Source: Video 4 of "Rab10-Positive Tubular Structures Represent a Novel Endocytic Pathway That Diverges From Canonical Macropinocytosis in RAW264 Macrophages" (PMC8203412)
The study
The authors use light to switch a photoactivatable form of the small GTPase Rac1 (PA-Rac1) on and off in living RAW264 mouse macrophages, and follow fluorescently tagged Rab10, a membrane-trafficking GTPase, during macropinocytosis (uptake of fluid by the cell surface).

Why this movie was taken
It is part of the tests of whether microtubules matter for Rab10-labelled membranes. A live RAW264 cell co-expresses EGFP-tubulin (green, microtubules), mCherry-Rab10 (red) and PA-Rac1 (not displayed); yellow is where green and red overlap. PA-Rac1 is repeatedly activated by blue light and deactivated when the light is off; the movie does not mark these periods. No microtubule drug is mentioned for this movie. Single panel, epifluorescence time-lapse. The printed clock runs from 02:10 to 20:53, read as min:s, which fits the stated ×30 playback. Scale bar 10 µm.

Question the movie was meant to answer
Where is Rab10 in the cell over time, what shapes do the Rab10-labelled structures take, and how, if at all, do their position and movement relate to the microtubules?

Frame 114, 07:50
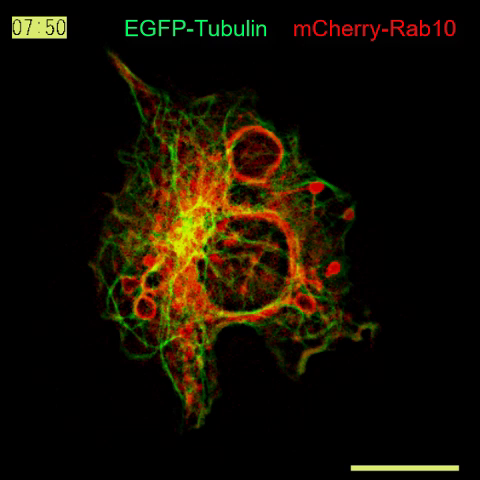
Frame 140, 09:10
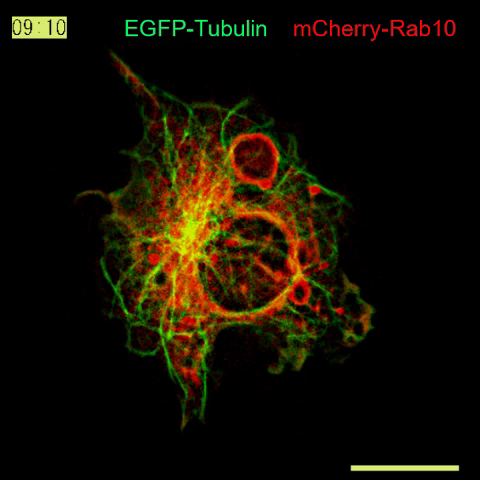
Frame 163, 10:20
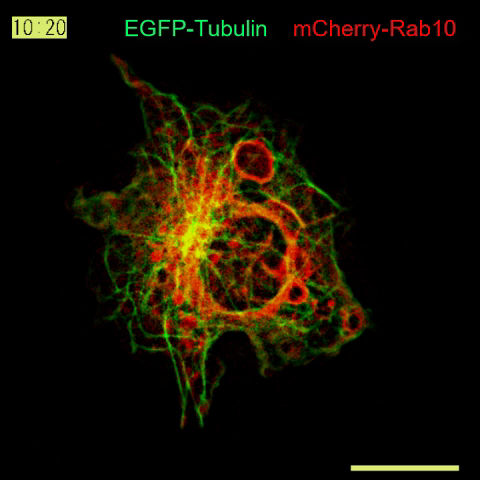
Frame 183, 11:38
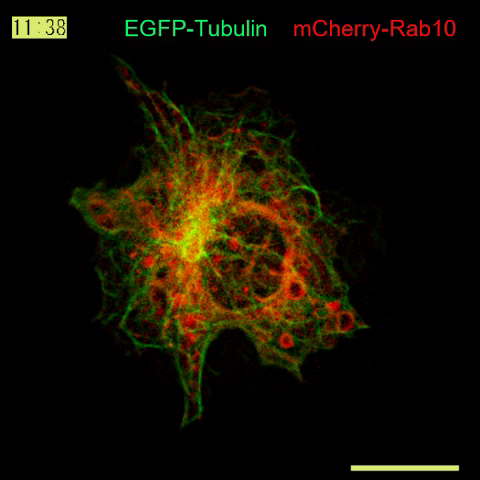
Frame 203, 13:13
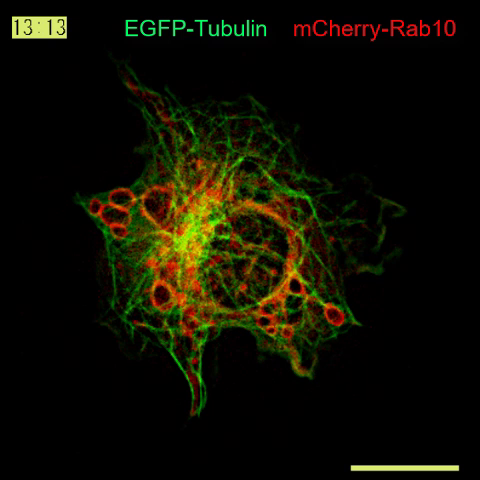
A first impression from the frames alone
Rab10 membranes gather repeatedly at the right nuclear edge, a second focus away from the organizing centre. Seen: an early vacuole settles at the lower-right nuclear edge. A new ring opens there around 08:20-08:40, while several tubulin and Rab10 strands converge on the spot (frames 132-152). Small rings gather there at 13:13, and a vacuole of about 3.5 µm is coated there from about 14:23 beside a tubulin bundle. The last rosette tubules also run to the right nuclear edge (20:03-20:43). Inference: some Rab10 tubules may be delivered to a perinuclear site, such as ER or nuclear-envelope contacts or non-centrosomal microtubule ends, and not simply to the organizing centre. Rab10's known ER association makes this plausible. The alternative is that the nucleus blocks or traps membranes moving in from the right.

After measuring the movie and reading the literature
No clear second Rab10 gathering point beside nucleus
In one cell, Rab10 membranes do reach the side of the nucleus far from the microtubule centre, but the evidence fits membranes being blocked by, or passing round or over, the nucleus better than it fits a second destination, although the counts are too small to rule one out.

Missing tests first: depth, ER or nuclear-envelope markers and microtubule polarity are not in these files, so neither docking nor passage under the nucleus can be proved. Everything below is one cell, plus two informative comparison cells.

The listed events are real, 5 of 5: an early vacuole at the lower-right nuclear edge, a ring opening beside it around 08:10-08:40, later small rings and a large vacuole there, and final rosette tubules reaching the right edge. Images are 10 s apart.

Whether they make a second focus is another matter. Rab10 just outside the nucleus is two to six times dimmer on the right than on the organizing-centre side. The right is the minimum in 2 of 4 time blocks. Yet at 07:20-12:40 one lower-right bin had the highest Rab10-to-tubulin ratio of all twelve, which goes against my reading. Detected ring births there were 5 of 46, with 3.8 expected; but my outline and detector missed three real rings, and adding them gives about 8 of 48. So enrichment is neither shown nor excluded. A shrinking blob nearby lost Rab10 while the ring zone briefly gained a similar amount, compatible with transfer, though nothing lasted.

Geometry offers the simpler account. The nucleus stands between the right side and the organizing centre. From about 14:13 a tubulin bundle can be followed by eye from that centre across the nucleus to the spot; it beats random paths in 5 of 10 images, and in 0 of 5 earlier ones. The rosette tubule continues inside the nuclear outline in 2 of 6 images; a straight-line test was negative. The authors' enlarged Fig 4A of this cell shows that continuation by eye. In the confocal Movie 2 cell, tubules bend along two nuclei, later cross one, and meet in one region (Fig 1D). No second focus appears by eye in any of 5 other movies, though only 2 could show one.

A nuclear-envelope microtubule site is known in osteoclasts derived from RAW264.7 cells, but undifferentiated cells stained negative for its organizer. The strand meeting at 08:40-09:40 remains partly unexplained.

The nearest paper is the source itself, which reports movement along microtubules to the perinuclear Golgi region. What is left is a minor remark on how far-side membranes meet the nucleus. Blocking or passage: about 75%. A true docking site: about 8%.

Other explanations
1. Lodging only: ruffle-derived vacuoles drift in and rest against the nucleus, no tubule delivery. Fits the early and the f223-274 vacuoles; a version of the best explanation, about 60% for those vacuoles; motion was not tracked quantitatively. 2. Projection: widefield thickness makes the rim bright and fibres at different heights seem to meet. Probably contributes, about 50%; needs z. 3. Second microtubule-organizing site at the nuclear envelope: for, the strand meeting at f132-152; against, tubulin in the right bins is 33-47 versus 81-180 at ±165 degrees, and undifferentiated mononucleated RAW264.7 cells stained negative for the nuclear-envelope organizer AKAP6; about 5%. 4. Docking at ER or nuclear-envelope contacts: for, the persistent ring and the local ratio peak; no marker, untested; about 8%. 5. Drift or splicing: nucleus stays within a few pixels by eye; does not create the rings.

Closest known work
PMC8203412 (source; opened in passages and figures) is nearest: same tubules, same microtubule-linked perinuclear movement. Left as new: only the remark that far-side membranes meet the nucleus first, in one cell. PMC11760598 (opened in passages): one pericentriolar/perinuclear Rab10 accumulation in cytomegalovirus-infected fibroblasts; different cells, no far-side focus. PMC12863296 (opened in passages): RAW264.7-derived osteoclasts have nuclear-envelope plus centrosomal microtubule sites; undifferentiated cells AKAP6-negative. PMC5757295 (abstract only): lists RAB10 as an ER-shape regulator. PMC4930482 (abstract only): ER-based RNF26 positions the perinuclear endosome cloud; not about Rab10.

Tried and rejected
Straight-line extension of the tubule past the nuclear edge: negative, then replaced by a least-cost path, which always seeks ridges and was therefore compared with f331-337 and with nuclear percentiles. First ring detector returned nothing; the second marks gaps in the nucleus and organizing centre, so births on or inside the fixed outline and within 3.2 µm of the centre were dropped, which also removed at least one real ring. Ring-birth non-enrichment is therefore not robust. Blob-to-ring transfer: no lasting gain, but a matching transient gain.

